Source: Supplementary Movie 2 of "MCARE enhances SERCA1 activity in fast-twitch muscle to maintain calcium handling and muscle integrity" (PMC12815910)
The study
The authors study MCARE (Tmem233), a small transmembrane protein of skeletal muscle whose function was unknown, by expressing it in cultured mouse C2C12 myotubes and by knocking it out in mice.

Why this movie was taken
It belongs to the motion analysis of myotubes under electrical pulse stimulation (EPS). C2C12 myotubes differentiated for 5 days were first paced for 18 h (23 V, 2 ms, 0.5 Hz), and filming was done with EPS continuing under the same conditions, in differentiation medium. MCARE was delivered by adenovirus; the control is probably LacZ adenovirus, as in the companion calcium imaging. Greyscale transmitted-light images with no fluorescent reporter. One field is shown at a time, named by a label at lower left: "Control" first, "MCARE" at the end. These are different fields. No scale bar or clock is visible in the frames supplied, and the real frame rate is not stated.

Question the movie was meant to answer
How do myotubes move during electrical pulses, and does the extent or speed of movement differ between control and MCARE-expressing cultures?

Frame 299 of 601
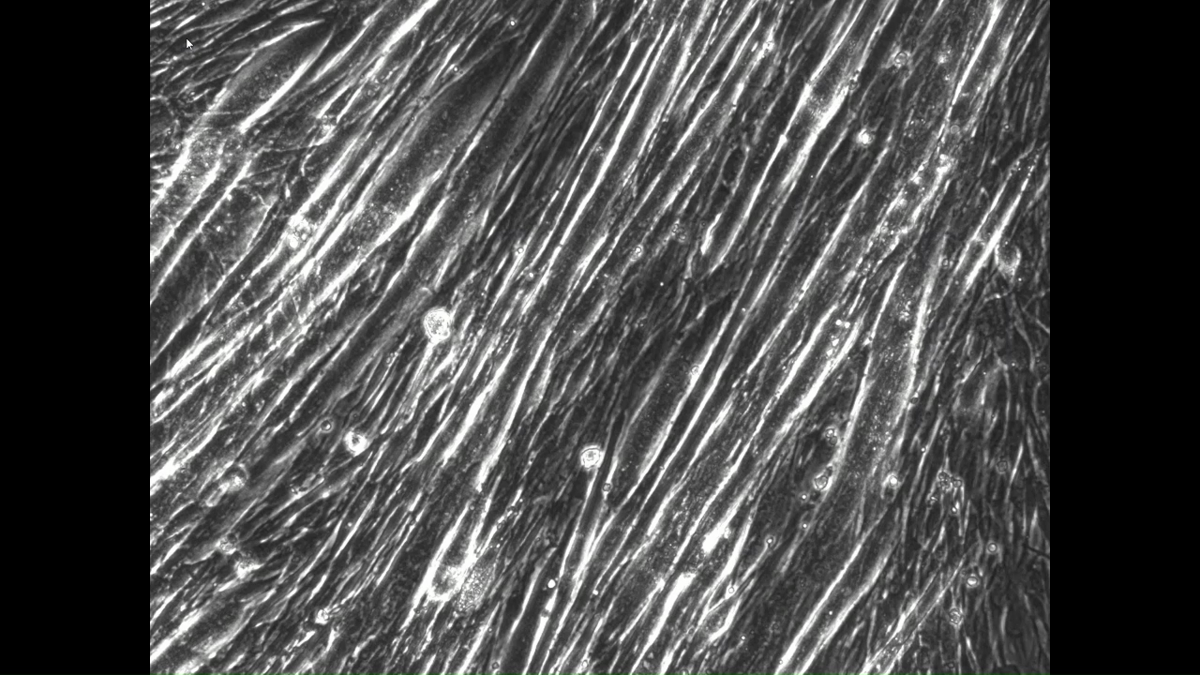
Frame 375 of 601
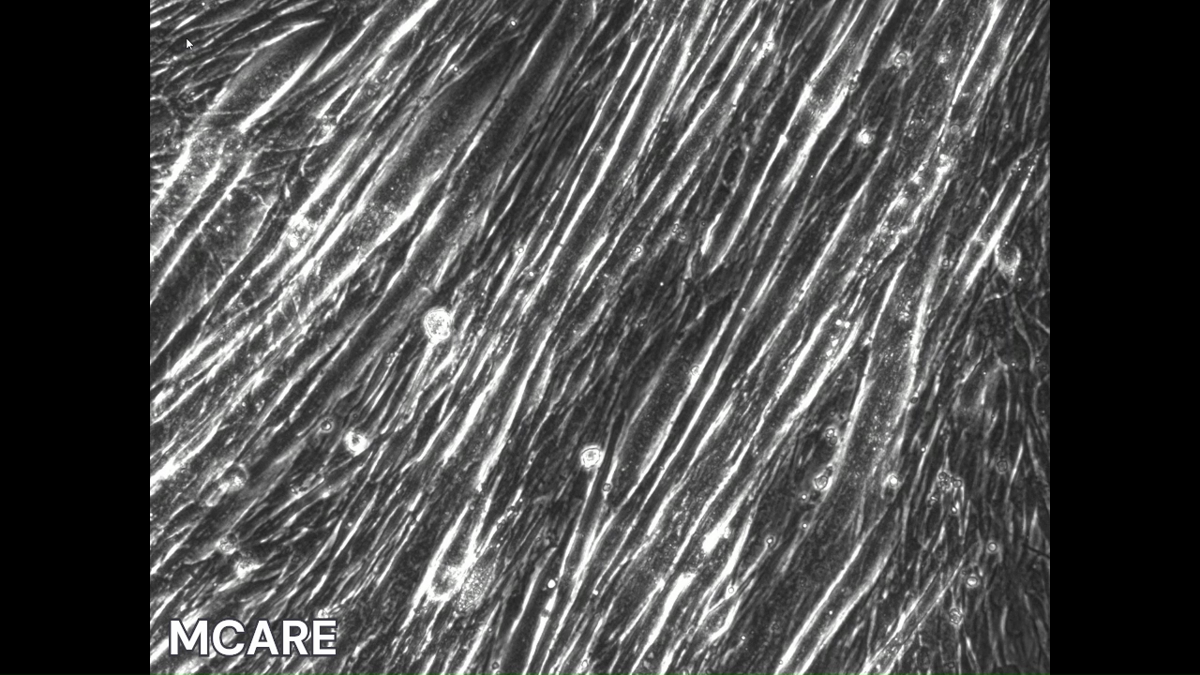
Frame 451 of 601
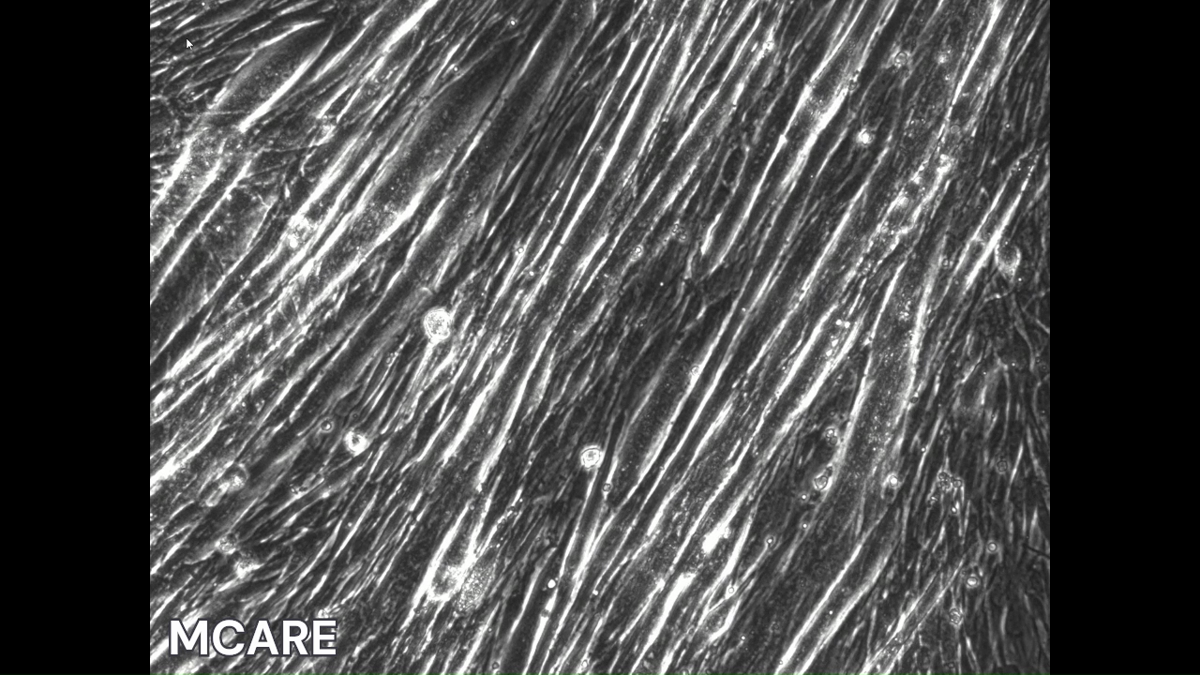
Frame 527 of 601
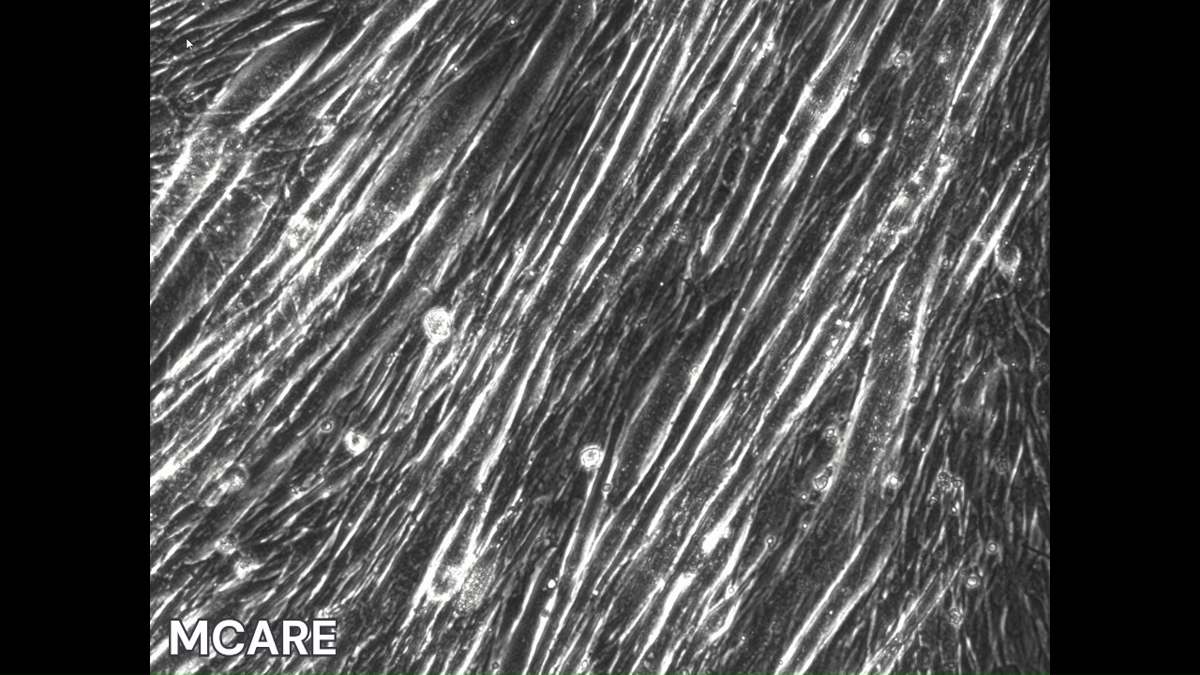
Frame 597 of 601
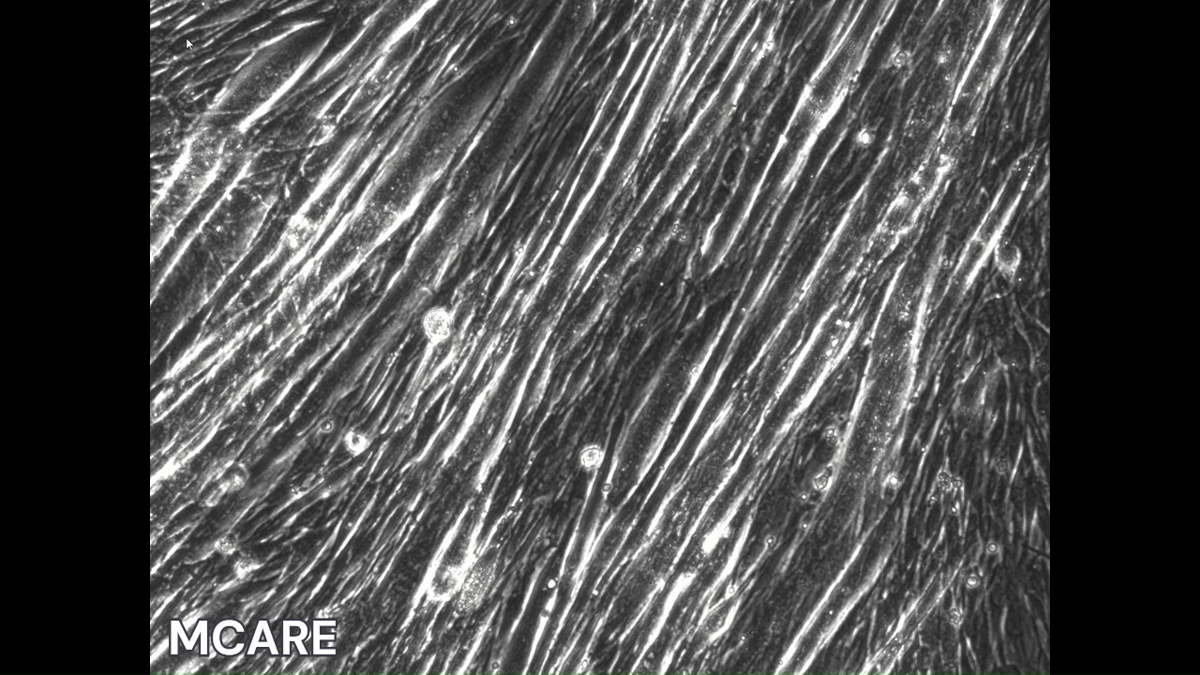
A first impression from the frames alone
MCARE myotubes keep the pacing rhythm but pull about a quarter as far and more slowly. Seen: MCARE onsets (near 372, 466, 561) are about 94 frames apart, as in control (near 36, 130, 222). Peak displacement in the most mobile areas is about a quarter of control. The rise takes a similar number of frames, so speed falls with distance. No beat is missed and the sheet returns to or nearly to rest each time, which argues against failed capture, calcium left high or contracture. Established: twitch size depends on released calcium, sarcomere maturity and mechanical load. Inference: MCARE lowers what each pulse achieves, most simply through less calcium release. The companion calcium movie points the same way (about 5% against 13% field-averaged rise). The displacement ratio is lower than the calcium ratio, as a cooperative troponin response would predict, but the cultures differ. With one field per condition, packing and anchorage could also produce the difference.

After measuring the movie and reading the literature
MCARE weakens paced muscle-cell twitches, as already published
In one filmed field, muscle cells carrying extra MCARE twitch at every filmed pulse but move only about a fifth as far as in the control field, and for a shorter time; the source paper already reports smaller, shorter twitches from nine fields per group.

What cannot be tested here comes first. The movie has one field per condition, so it cannot separate MCARE from packing or anchorage, and it carries no calcium signal. Calcium and motion were never recorded in the same myotubes, and store content could not be measured. The cause of the smaller twitch is therefore inferred.

What is seen is clear. Each pulse makes a myotube pull and then let go. Both fields twitch every 92-94 frames, with 3 of 3 full beats in each and a near-return to rest. A tracker that recovers known shifts to about 0.02 px gives peak movement of 3.9-6.3 px in the most mobile control areas and 0.75-1.1 px in the MCARE field, a ratio of 0.18-0.19. More than 1 px of movement occurs in 48-54 of 126 control tiles and 2 of 126 MCARE tiles. The first reader's "about a quarter" is a little high; my own first tracker agreed with it but was biased.

MCARE twitches are also briefer. In tiles of equal amplitude (0.5-1 px) the width at half height is 10.9 frames (15 tiles) against 16.5 (26 tiles); none of the 15 exceeds the control median. Control width does not depend on amplitude, so smallness alone does not explain this. Against a simple faster-relaxation reading, displacement-normalised relaxation speed is nearly equal in this movie, 0.154 against 0.146 per frame (4 and 37 tiles). Tiles are neighbours in one sheet, so these counts are descriptive.

None of this is new. The paper cites this movie for reduced displacement, and Fig. 2g-k plots displacement, velocities and shorter half-relaxation for 27 myotubes from nine fields per group. That replication, with unchanged differentiation, fusion and pump and release-channel protein, argues against packing, although the strongest myotubes were chosen and in vitro work was not blinded.

The calcium reading is partly supported. Movie 1 shows rises of 13.0% and 5.2%, and the paper shows a smaller peak and, with stronger pulses, a faster decay. Movie 1 itself shows equal half-decay. "Less release" is one option; the authors favour faster clearance. Thapsigargin and knockout raise calcium without changing displacement, and a longer pulse narrows the calcium gap, so weaker excitation or release may contribute. DWORF, a related activator of the pump, raises release instead. I put that extra contribution, as a new finding, at 0.15; the movie cannot decide it.

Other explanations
1. Field, packing or anchorage. For: one field per condition, different layouts, not matched. Against: nine fields per group in the paper show the same direction; differentiation and fusion do not differ from LacZ. As main cause about 0.1, but it may set the size in this pair.
2. Weaker excitation or release, alone or with faster pumping. For: thapsigargin and knockout results above; the calcium gap narrows with a 6 ms pulse (about 0.18 vs 0.50 at 2 ms, about 0.6 vs 0.83 at 6 ms, read by eye). Against: responsive fraction equal (P=0.98), tau shorter. About 0.2-0.25 as a contributor.
3. Contracture, high resting calcium or failed capture. Against: near-return to rest and 3 of 3 full beats followed; F0 unchanged. Below 0.05.
4. Brief only because small. Against: control width is independent of amplitude and matched tiles still differ. About 0.05, in this pair.
5. Tracking artefact. It did affect my first numbers; the validated tracker keeps the effect and enlarges it. Below 0.03.
6. Observer selection. Three strongest myotubes per field were chosen, and in vitro work was not blinded. Could bias size; about 0.1.

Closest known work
PMC12815910 (opened, the source): same experiment and same direction. Its displacement ratio is about a quarter by eye; this field pair gives about a fifth. Nothing of the main finding is left as new.
PMC8203291 (opened, passages): DWORF activates SERCA and opposes phospholamban; similar in kind, but it raises store load and release amplitude, opposite to the fall seen with MCARE, and in a different cell system.
PMC3534077 (not opened; abstract in search): paced C2C12 contraction with Fluo-8 calcium, without MCARE.
Searches showed no other paper on MCARE and twitch distance; only the searched, openly licensed literature is covered.

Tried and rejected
Dense tile matching gave no output. Coarse template matching was biased at small shifts; its ratios and half-relaxation times are superseded. A gradient tracker with a sign error failed its known-shift test and is discarded; the corrected one passed. The control disturbance at 173-195 was tested as a twitch and rejected, since all tiles move together. 'Small twitches are brief because small' was tested within control and not supported. Faster calcium clearance was sought in Movie 1: half-decay equal, 1/e 15 vs 13 frames, so not shown there.

